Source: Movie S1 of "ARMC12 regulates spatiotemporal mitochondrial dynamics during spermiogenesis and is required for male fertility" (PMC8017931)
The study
The authors use CRISPR/Cas9 to make mice carrying mutations in Armc12, a gene expressed mainly in the testis, and examine their sperm to learn what the protein does in sperm formation and function.

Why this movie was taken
It is part of the sperm motility analysis. It shows live spermatozoa from the cauda epididymis of a male heterozygous for an 8-bp deletion (label in frame: Armc12-8/wt KO; one mutant and one wild-type copy). Heterozygotes serve as controls, and a separate movie shows homozygous mutant sperm. The sperm were filmed after 30 min of incubation in TYH medium, which can induce capacitation. Single panel, greyscale, bright sperm on a dark background; no fluorescent marker is stated for this movie, and the exact imaging mode is not given. The file has 119 frames of 600 by 400 pixels. No clock or scale bar is visible in the frames supplied, and the frame interval is not stated.

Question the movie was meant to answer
What do sperm of this genotype look like, and how, if at all, do they move?

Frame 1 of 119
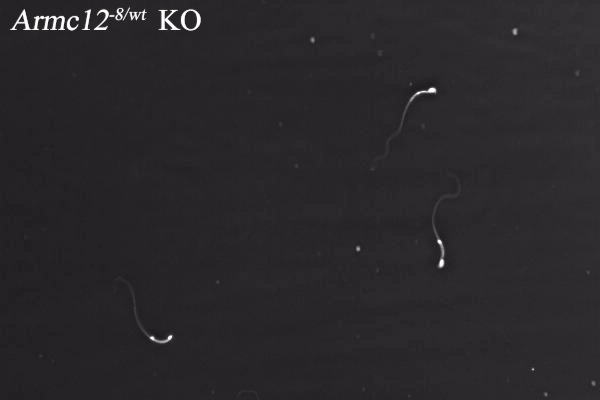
Each mouse spermatozoon here is a stripped-down swimming cell: a compact head carrying condensed DNA, a midpiece where mitochondria wrap the flagellar core, and a long, tapering principal piece. Normally, dynein motors slide the axoneme's microtubule doublets against one another using ATP from glycolysis and mitochondria, and the sliding becomes bends that travel toward the tail tip and push the cell head-first. In TYH, bicarbonate, calcium and albumin can raise cAMP and promote capacitation.

The male carries one intact Armc12 copy. Although half his sperm should inherit the deletion, developing spermatids share products through cytoplasmic bridges, so most are probably supplied with normal protein. The test is whether that supports normal shape and beating.

Three complete sperm are clearly visible, each with an intact head–tail connection and a bright midpiece continuous with a fainter principal piece. Two carry a bright spot about a fifth of the way down the tail, near the expected midpiece–principal piece junction; it is probably a retained cytoplasmic droplet, common in cauda sperm, though a local bend could scatter light similarly. The flagella hold smooth C- and S-shaped curves, as a beating tail would, but one frame cannot show movement or capacitation.

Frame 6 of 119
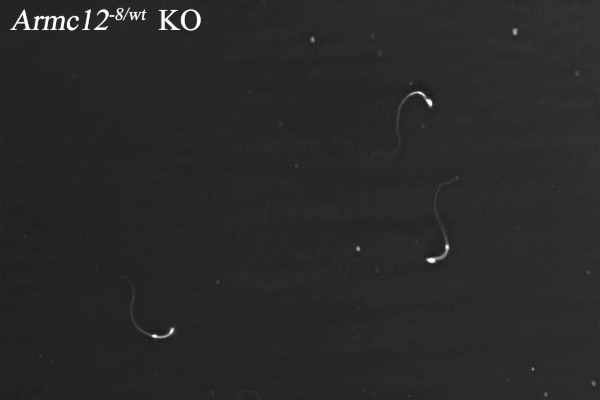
These heterozygous sperm are actively beating, so their axonemal motors work. In the upper sperm, a bend in the principal piece moves steadily toward the tip while the midpiece curves more and swings the head round. The sperm below it tightens its midpiece from a shallow arc into a hook, turning its head through roughly a right angle, while its distal bend moves outward and the curl at the tip disappears. Nearby particles stay put, so flow is not moving the cells.

Probably dyneins on one side of the axoneme are sliding doublets near the head, starting a new bend as the older one travels away. The midpiece flexes smoothly, so its mitochondrial sheath does not visibly stiffen it. The third sperm changes shape less.

The heads swing but barely advance, as expected if this covers only part of a beat; neither progression nor hyperactivation can be judged yet. In two sperm the bright spot stays at the same place along the tail as curvature changes, favouring a droplet over a bend.

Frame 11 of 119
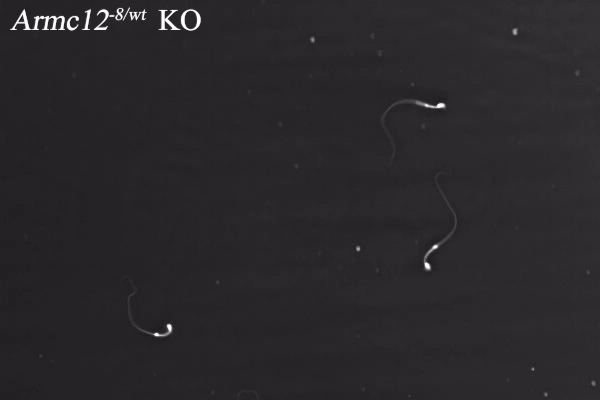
The upper two sperm reverse their beat near the head, showing that their axonemes can switch bending direction as well as make a bend. In the lower of this pair, the hooked midpiece straightens and then curves the opposite way, swinging the head through most of a right angle, while the original bend moves into the middle of the principal piece. The upper sperm is slightly behind: its midpiece arch passes down the tail, leaving the midpiece nearly straight with a hint of reverse curvature.

Dynein activity has probably switched to the opposing side of the axoneme, so each tail now carries an older bend with a new one forming behind it. The third sperm is still tightening its midpiece hook while an opposite bend reaches its tail tip, so the cells beat out of phase, each on its own rhythm.

The reversal took about five frames, or four steps of real motion because frame 8 only repeats frame 7; the momentary freeze there is not a pause in the beat. Beat frequency needs the frame interval. The upper sperm's head shifts forward slightly, partly because its midpiece straightens; net progression remains unproven.

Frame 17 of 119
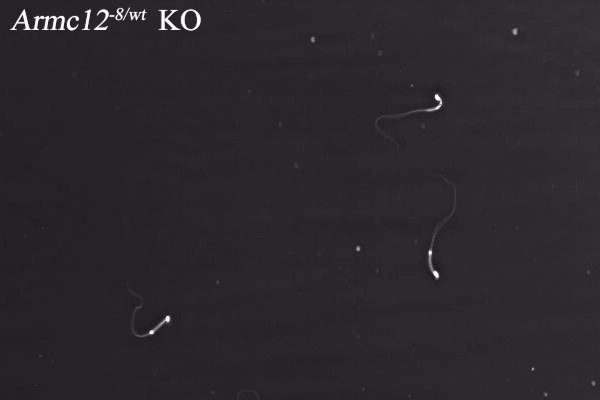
All three flagella pass their newest bends on from the midpiece into the principal piece, so the repeating cycle of bend, switch and travel continues. The upper sperm, whose midpiece had only begun to reverse, now completes the switch: its midpiece curls into a tight hook and swings the head through about a right angle, while the older bend moves down the tail and sharpens. Its lower neighbour tightens the reversed hook and then relaxes it to a shallow arc as the older bend nears the tip. The third sperm holds its hook briefly, then straightens its midpiece within a few frames as that bend moves beyond the presumed droplet.

Probably dynein-driven sliding builds curvature near the head until motors on the opposing side take over, while ATP-powered sliding keeps the earlier bend travelling. The midpiece recoils and reverses freely, strengthening the case for a flexible sheath.

The upper sperm's forward shift has not been sustained: its head has swung sideways and back. Beating is clear, but progression is still minimal.

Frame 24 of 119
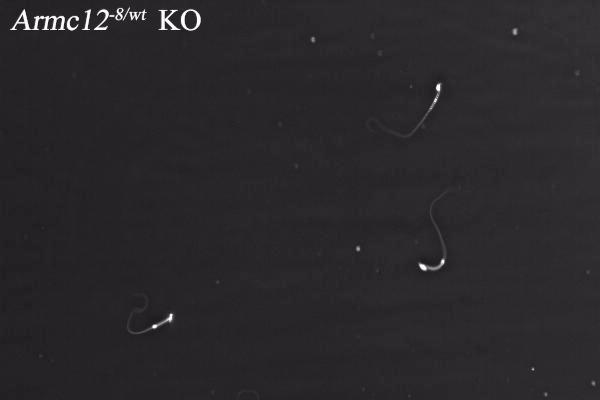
The middle sperm completes roughly one beat cycle, so its motor switching repeats. Its midpiece straightens, then curls into a hook on the side it used around frame 6, swinging the head through about a right angle. Its previous arc is now a bend well along the principal piece, while the bend ahead of it has run out toward the tip. The cycle lasts about 18 frames. Every sixth frame repeats the one before it, so this is about 15 steps of real motion, still untimed without a frame interval.

The upper sperm holds its hook for several frames, then unwinds it quickly as the bend passes into the principal piece. Probably dynein-driven sliding keeps the hook loaded until switching and elastic recoil of the axoneme and outer dense fibres let it go. The third sperm keeps its midpiece nearly straight while its tail tip curls, so its next proximal bend starts later.

The heads mostly swing in place. Weak attachment to the glass could limit progression despite active beating, but the sideways swings argue against firmly fixed heads.

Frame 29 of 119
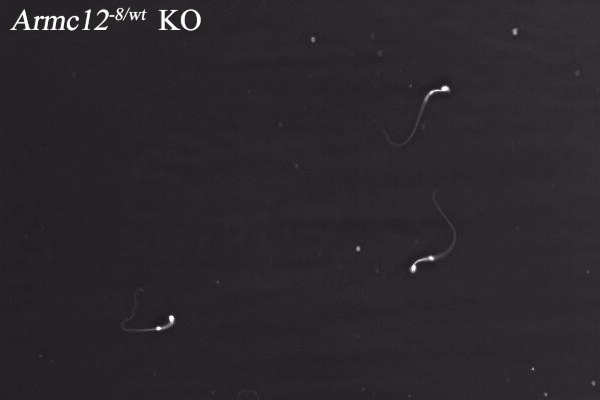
The middle sperm reverses its midpiece again, making the same switch it made between frames 6 and 11 about 18 frames later, which supports a regular oscillator. Its hook slides past the presumed droplet into the principal piece; the midpiece flattens, then curves the other way and swings the head, fastest in the last two or three frames. Head and droplet shift together by about half a midpiece, but across the line of the tail, so this is mostly side-swing rather than progress.

The upper sperm starts a new midpiece bend opposite to its former hook, now a rounded bend in the principal piece, while its tip curl opens. The third sperm does not follow this pattern. After about ten frames with an almost straight midpiece, it hooks again on the same side as its last hook, with a long straight stretch before the older bend, and its head is barely displaced.

Probably the opposing dyneins engage near the head of the upper two once the previous bend has moved on, so their tails carry alternating bends that push against the fluid. In the third, the opposing set seems to act only weakly before the first set pulls again. The upper midpiece's beaded look vanishes within a few frames, so it is no evidence of mitochondrial gaps.

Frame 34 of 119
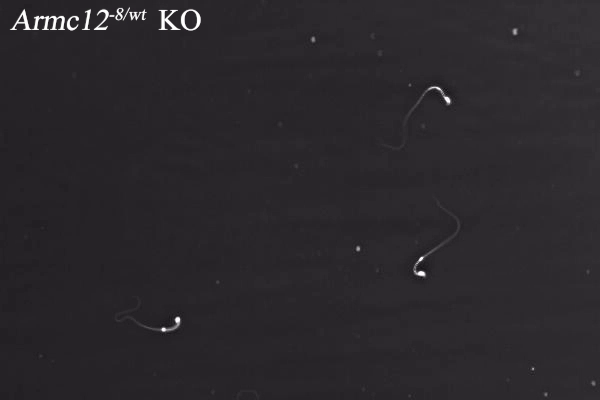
All three sperm load a new bend near the head while older bends run out along the tail. The middle sperm tightens its reversed midpiece into a hook, turning its head through more than a right angle. The upper sperm deepens its new midpiece bend into a broad arch as its former hook approaches the tip. Both turn quickest at first and slow as curvature builds, probably because elastic resistance from the axoneme, outer dense fibres and mitochondrial sheath increasingly opposes dynein-driven sliding.

The third sperm gives the clearest hint of thrust: it holds its midpiece hook while head and presumed droplet move forward steadily by roughly a head length, as its distal bend travels backward and tightens. Fluid drag on that bend could push the cell forward, but recoil remains possible until the gain survives a full beat.

The beaded midpiece look returns in the middle sperm, and faintly in the upper one, as they curve, so it probably reflects light scatter from a bent sheath rather than damage.

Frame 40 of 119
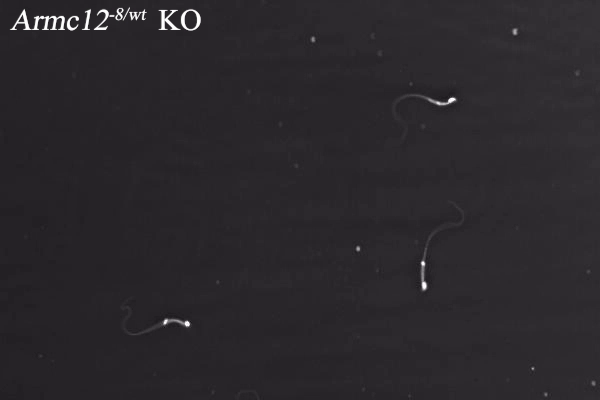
All three sperm release their midpiece hooks and pass the bends into the principal piece, each again at its own pace. The third switches fastest: its midpiece straightens within about two frames, then arches the opposite way as the old bend slides past the presumed droplet. The middle sperm unwinds more gradually to nearly straight, turning its head through about a right angle, while its distal bend sharpens near the thin tip. The upper sperm only begins reversing near the neck, in the posture it held around frame 11, suggesting a cycle near 29 frames against the middle sperm's 18.

Dynein switching, helped by elastic recoil of the outer dense fibres, probably drives these releases. The middle sperm's beading smooths out as its midpiece straightens, supporting curvature-dependent scatter.

The third sperm keeps its forward gain through the switch, and the middle sperm's droplet also edges forward. This favours weak thrust over recoil alone, though most head displacement is still unwinding.

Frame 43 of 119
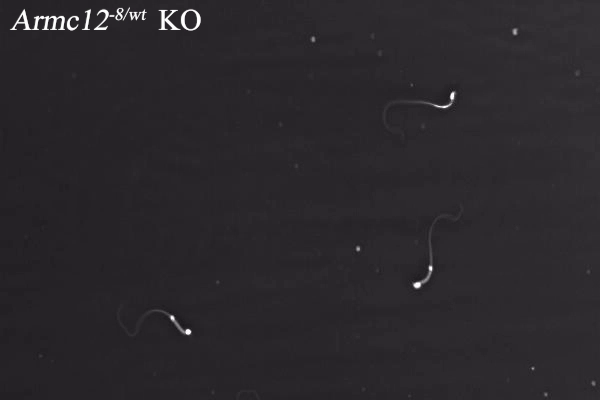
The upper and middle sperm load fresh midpiece bends while the third sends its bend down the tail. In the middle sperm, the nearly straight midpiece curves steadily opposite to its frame-34 hook, swinging the head through about 40 degrees, so the new hook is still only part-formed. This is the side loaded around frame 24, so its roughly 18-frame rhythm continues. The upper sperm completes the reversal it began at the neck: its head turns sharply, the tail behind the midpiece flattens, and the older bend moves tipward.

The third sperm behaves differently. Its shallow arch passes the presumed droplet into the principal piece within three frames, without first tightening into a held hook like the opposite one at frame 34. Its dyneins or passive structures are perhaps biased to one side. In other mouse sperm, calcium regulates such beat asymmetry, and capacitating conditions make the beat strongly one-sided (PMC3854790), but this movie measures neither calcium nor capacitation.

Heads mainly pivot. The third sperm's droplet moves forward while its head goes sideways, indicating midpiece rotation rather than new progress.

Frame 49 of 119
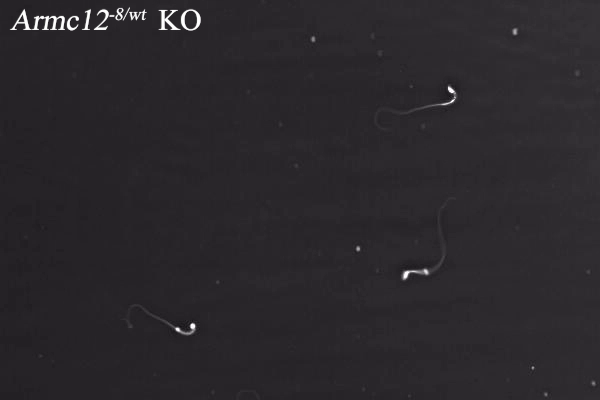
The middle sperm completes another switch: its midpiece curls further and turns the head, then the bend slides past the presumed droplet into the principal piece. In the last frame the region behind the head abruptly bends the other way, tipping the head over. Earlier reversals came near frames 11 and 29, so this one near 49 fits its roughly 18- to 20-frame cycle. The slow curl and sudden release suggest that elastic strain builds until the opposing dyneins take over.

The third sperm instead curls its straight midpiece into a hook on the side held around frame 34, as its previous arch runs tipward. A deep hook here but only a shallow arch on the other side strengthens the case for a one-sided beat.

The upper sperm tightens a hook close to its neck more slowly, resembling frame 17 and supporting its 29-frame cycle. The third sperm's droplet edges forward by under a head length, with sideways movement too, so thrust remains weak and partly inseparable from rotation.

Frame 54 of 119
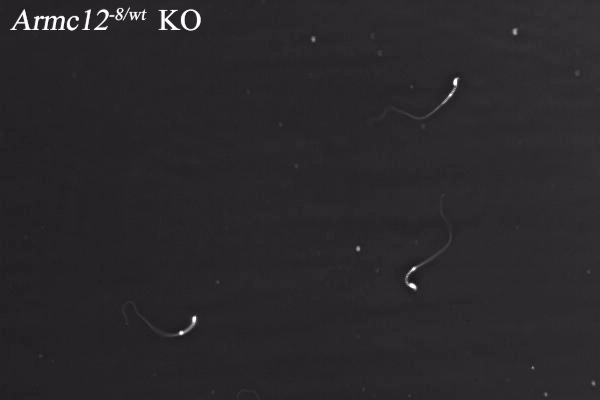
The upper and third sperm let go of their midpiece hooks while the middle sperm loads a new one. The upper sperm holds its hook until about frame 51, then unwinds it within two or three frames. The bend runs into the principal piece and sharpens there as the tip curl opens. It made the same release near frame 24, supporting its cycle of about 29 frames. The third sperm also holds, then relaxes its hook to an arc that spreads past the presumed droplet, so both probably hold strain until dynein activity switches.

The middle sperm curls its newly reversed midpiece smoothly into a hook, the posture it held 20 frames ago at frame 34, so its rhythm persists.

Its beading returns with curvature, but the upper midpiece stays beaded while nearly straight. Curvature alone therefore does not explain the pattern; tilt or focus may contribute.

The heads still mainly swing. The third sperm's droplet shifts by less than a head length, so progression remains weak.

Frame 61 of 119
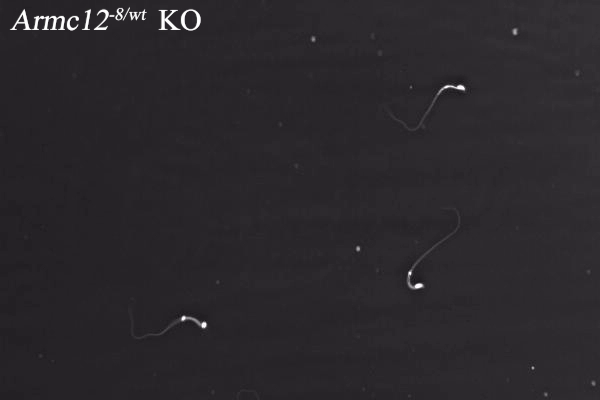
The third and upper sperm switch bending direction near the head, while the middle sperm holds its hook. The third sperm straightens its midpiece by frame 57, then arches it the opposite way, fastest in the last frames, as its former hook runs down the principal piece. It made the same reversal near frame 40, suggesting a cycle of about 20 frames. The upper sperm stays nearly straight until about frame 57, then bends at the neck and midpiece, turning its head through most of a right angle. Its similar turn near frame 29 supports its 29-frame cycle.

The middle sperm does not unwind on schedule: its hook persists beyond frame 60, although its distal bend keeps moving tipward. Its roughly 20-frame rhythm is therefore less regular than I suggested. Perhaps the opposing dyneins near the head engage late, while the bend already launched travels on.

The upper midpiece loses its beading as it curves, further weakening the curvature explanation. The third sperm's droplet moves mainly sideways, so this beat gives little new progress.

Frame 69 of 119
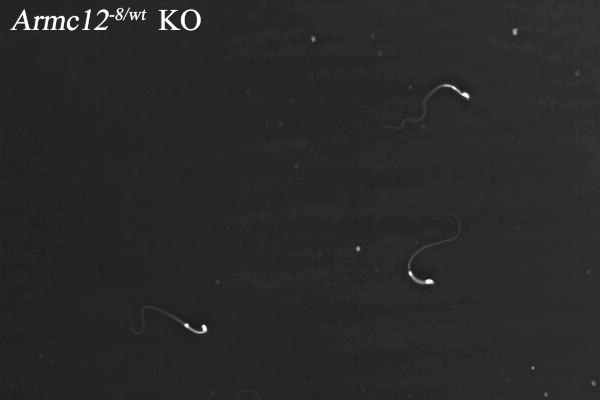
The middle sperm's oscillator slows while its neighbours keep cycling. Its hook relaxes into a broad arc past the presumed droplet by about frame 65, then the whole tail barely changes through frame 69. The distal bend nearly stalls too, so the delay is no longer confined to the head end, and the 18- to 20-frame rhythm was temporary. Perhaps the opposing dyneins do not gain control, or the tail drags on the glass.

The third sperm completes its switch on schedule. Its arch slides into the principal piece by frame 64, then its midpiece curls into the hook seen near frames 34 and 49. Another passing arch followed by a deep hook supports its one-sided beat and 20-frame cycle.

The upper sperm broadens its arch into the principal piece while its distal tail folds into several short, sharp bends. Thinner outer dense fibres there probably resist bending less, though out-of-plane twisting could exaggerate this.

The middle sperm's droplet stays in place as its wave stalls, as expected if travelling bends supply the push. The third's droplet moves about a third of a midpiece, but mainly sideways, so this half-beat brings it little progress.

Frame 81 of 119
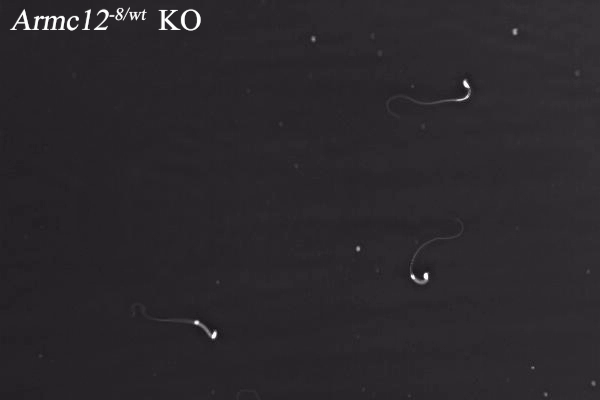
The middle sperm's motors are still working but have not reversed: its relaxed arc tightens again into a hook on the same side, slowly turning the head through roughly a right angle. Its tip curls over somewhat, while the distal bend barely travels. This argues against complete motor failure or the whole cell being stuck. Probably the same dynein set stays dominant near the head, so the midpiece bends without launching an opposite wave; tail drag on the glass could contribute.

The upper sperm reverses at the neck by about frame 73, then loads a hook, as around frames 11 and 40, keeping its roughly 30-frame cycle. Its sharp distal folds merge into one rounded bend, so they were passing bends rather than fixed kinks.

The third sperm holds its hook until about frame 75, then straightens and arches oppositely within four frames, 20 frames after its last such switch. Its presumed droplet advances by about a head length, mostly forward, supporting weak thrust; the other two gain little.

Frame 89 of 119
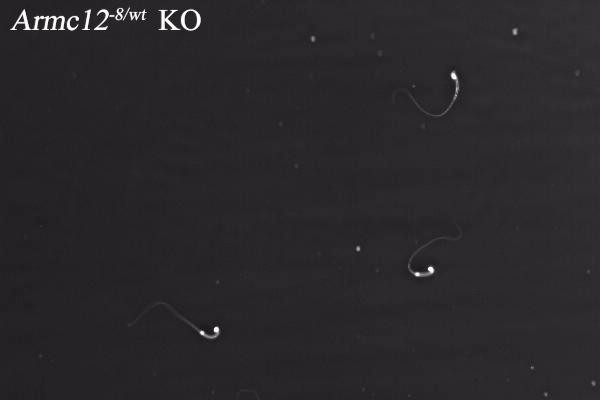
The middle sperm's stalled wave starts moving again, without a reversal. The rear of its hooked midpiece flattens while curvature gathers just behind the presumed droplet, so part of the bend is sliding into the principal piece, and its tip curl opens. The region nearest the head stays hooked. Propagation had therefore slowed rather than failed. The opposing dyneins have not yet visibly bent the neck the other way, so drag or a delayed motor switch could each still explain the long pause.

The upper sperm unwinds its hook fastest between about frames 82 and 85, passing it down the tail as a deep, rounded bend. Similar releases near frames 22 and 52 put this one about 30 frames after the last. This release is less complete, however: both earlier times the midpiece was straight and starting to reverse about five frames later, whereas now it keeps a shallow curve on the same side. Its opposing dyneins may also be late.

The third sperm again sends its shallow arch into the principal piece, then curls its midpiece into a deep hook by frames 88–89, slightly sooner than its usual 20 frames. Its one-sided beat has now repeated several times.

The third sperm's droplet moves mainly sideways and the middle one's only slightly, so this interval yields little progression.

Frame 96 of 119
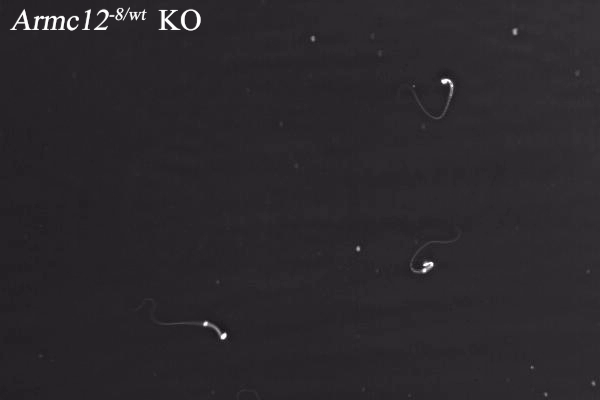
The third sperm keeps switching its dyneins, while the other two bend again on the side already bent. The third sperm releases its midpiece hook by about frame 93 and then arches the opposite way, swinging its head through about a right angle, roughly 17 frames after its last switch and so slightly early. Its older bend sharpens toward the thin tip.

The middle sperm does not complete the release that began before frame 89. A bend remains behind its presumed droplet, and its midpiece tightens again on the same side until the head folds back over it. The same dynein set probably re-engages before the opposing set takes control. Its visible midpiece also shortens, so part of the fold is probably a tilt out of the focal plane as the cell rolls.

The upper sperm now misses a reversal. On its 30-frame rhythm the midpiece should bend as it did near frames 29 and 60; instead it bends the opposite way, on the side of the deep principal-piece bend ahead of it, with only a straighter stretch between. Its opposing dyneins therefore probably failed to take over on time, as in the middle sperm, unless it too has rolled. Its head swings back and aside.

The third sperm's droplet moves mainly sideways, so this switch yields little progression.

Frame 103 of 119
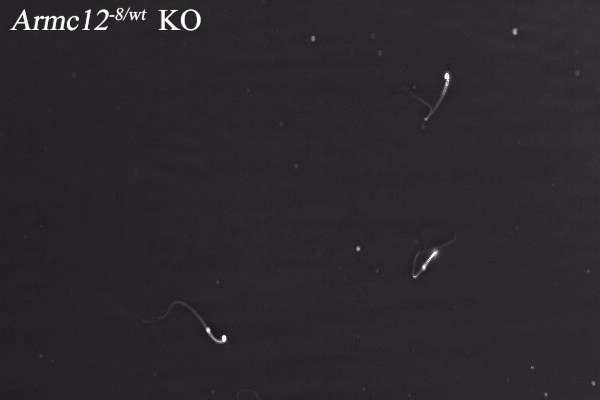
The middle sperm finally unloads the hook it has held or re-tightened since about frame 54. Its midpiece opens slowly from frame 97, then straightens quickly between frames 99 and 103, swinging the head outward while a tight bend collects just behind the presumed droplet. The long hold and fast release suggest that the dominant dyneins let go and stored elastic strain springs back. The midpiece has not yet curved the other way, so the opposing dyneins have not visibly taken over.

The upper sperm also unloads late. Its neck and midpiece unwind toward straight, as in its releases near frames 22 and 52, and so complete the one it left unfinished near frame 84. It has bent to this one side since about frame 70, roughly twice as long as in its earlier half-beats, so its 30-frame rhythm has broken. Its principal-piece bend sharpens from a rounded arc into a narrow fold. Both folds have a bright point at the turn, perhaps where the flagellum tilts out of plane, so they may be gentler than they look.

The third sperm passes its arch into the principal piece by frame 99–101, then starts its usual deep hook. Its droplet moves under a head length, mostly sideways.

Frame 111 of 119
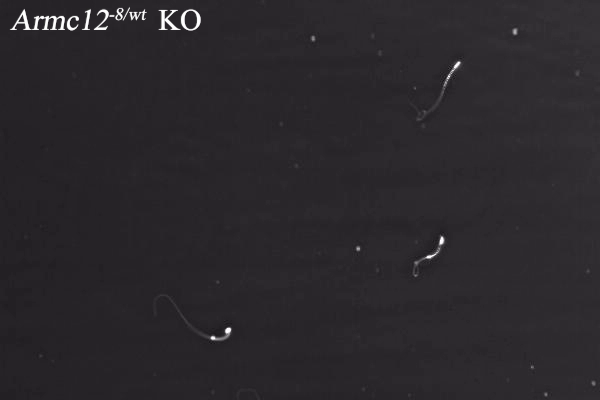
The third sperm holds and begins to release another deep hook. Its midpiece is tightly hooked by about frame 107, roughly 20 frames after the last hook, and starts opening by frame 111, while its arch runs to the tip. The presumed droplet gains about half a head length forward and moves further than that sideways, so it keeps its usual pace rather than surging. Fluid drag on the travelling arch probably supplies the push.

The upper sperm's sharp fold stays nearly fixed against the surrounding particles while its head moves forward and its neck begins a slight opposite curve. The fold therefore travels along the tail, and the midpiece was already too straight for unwinding alone to explain the gain. The fold opens into a small loop, so it is not a fixed kink. Beading sharpens in the straightening midpiece, again decoupling it from curvature.

The middle sperm bends its midpiece again from about frame 107, apparently in the same direction as the fold ahead of it, with only a short opposite bend between. Its dynein switching still looks incomplete or one-sided, unless the cell has rolled.

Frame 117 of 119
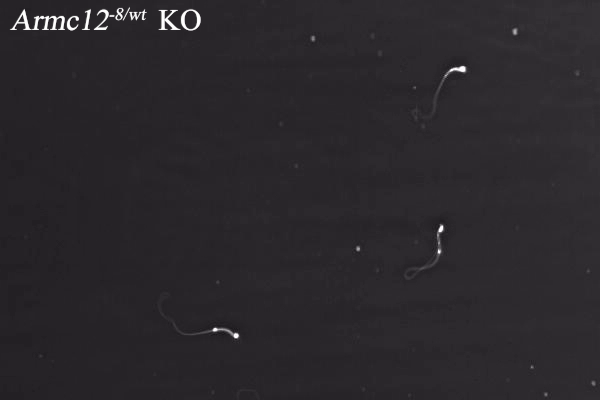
The middle sperm recovers propagation: it passes its new midpiece bend beyond the presumed droplet within about ten frames of starting it, instead of holding it for dozens as before. Its midpiece straightens, its tight distal fold opens into a wider loop, and head and droplet both shift by about half a midpiece, partly sideways, so thrust and unwinding probably both contribute. Its opposing dyneins still produce no clear reverse bend.

The third sperm switches on time, about 20 frames after its last reversal. Its hook straightens by frame 113, then becomes a shallow opposite arch by frame 117. Its droplet moves mainly sideways, so the head's advance is mostly unwinding.

The upper sperm turns its slight neck curve into a clear midpiece bend opposite to the rounded bend behind it. This is the bend it made near frames 29 and 60 and then missed, so its proximal bends alternate again after roughly twice the usual interval. Its loop breaks into short tip bends.

Near the movie's end, these heterozygous sperm remain intact and actively beating, and progress comes in short steps between larger sideways swings.

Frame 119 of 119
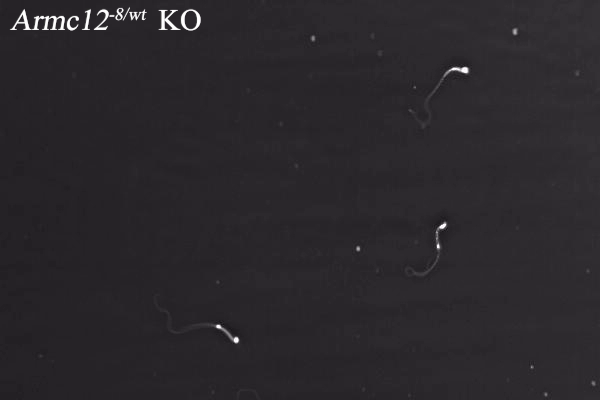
The middle sperm's opposing dyneins probably regain control near the head, producing the reverse bend I said was missing at frame 117. Its neck and front midpiece bend opposite to the principal-piece curve and tip the head over, on the side last used around frame 45. Its long one-sided phase therefore reflects delayed switching, not permanent loss, though rolling could exaggerate the turn. The distal fold runs toward the tip while the presumed droplet advances about half a head length, which suggests some thrust.

The third sperm passes its arch beyond its droplet about 20 frames after the last, and its midpiece straightens. The upper sperm keeps its midpiece arched as its opposite distal bend travels tipward and its head edges forward.

Across the movie, these three control sperm keep intact, flexible midpieces and generate, reverse and propagate bends, so one working Armc12 copy is compatible with active beating. The third has gained just over half a midpiece per steady beat. That is not unusually weak: one free-swimming mouse sperm elsewhere advanced 63 µm/s at 6.3 beats per second, about 10 µm a beat, while its head swung along a much longer path (PMC4354980). The movie cannot establish swimming speed, capacitation or ARMC12's molecular role.

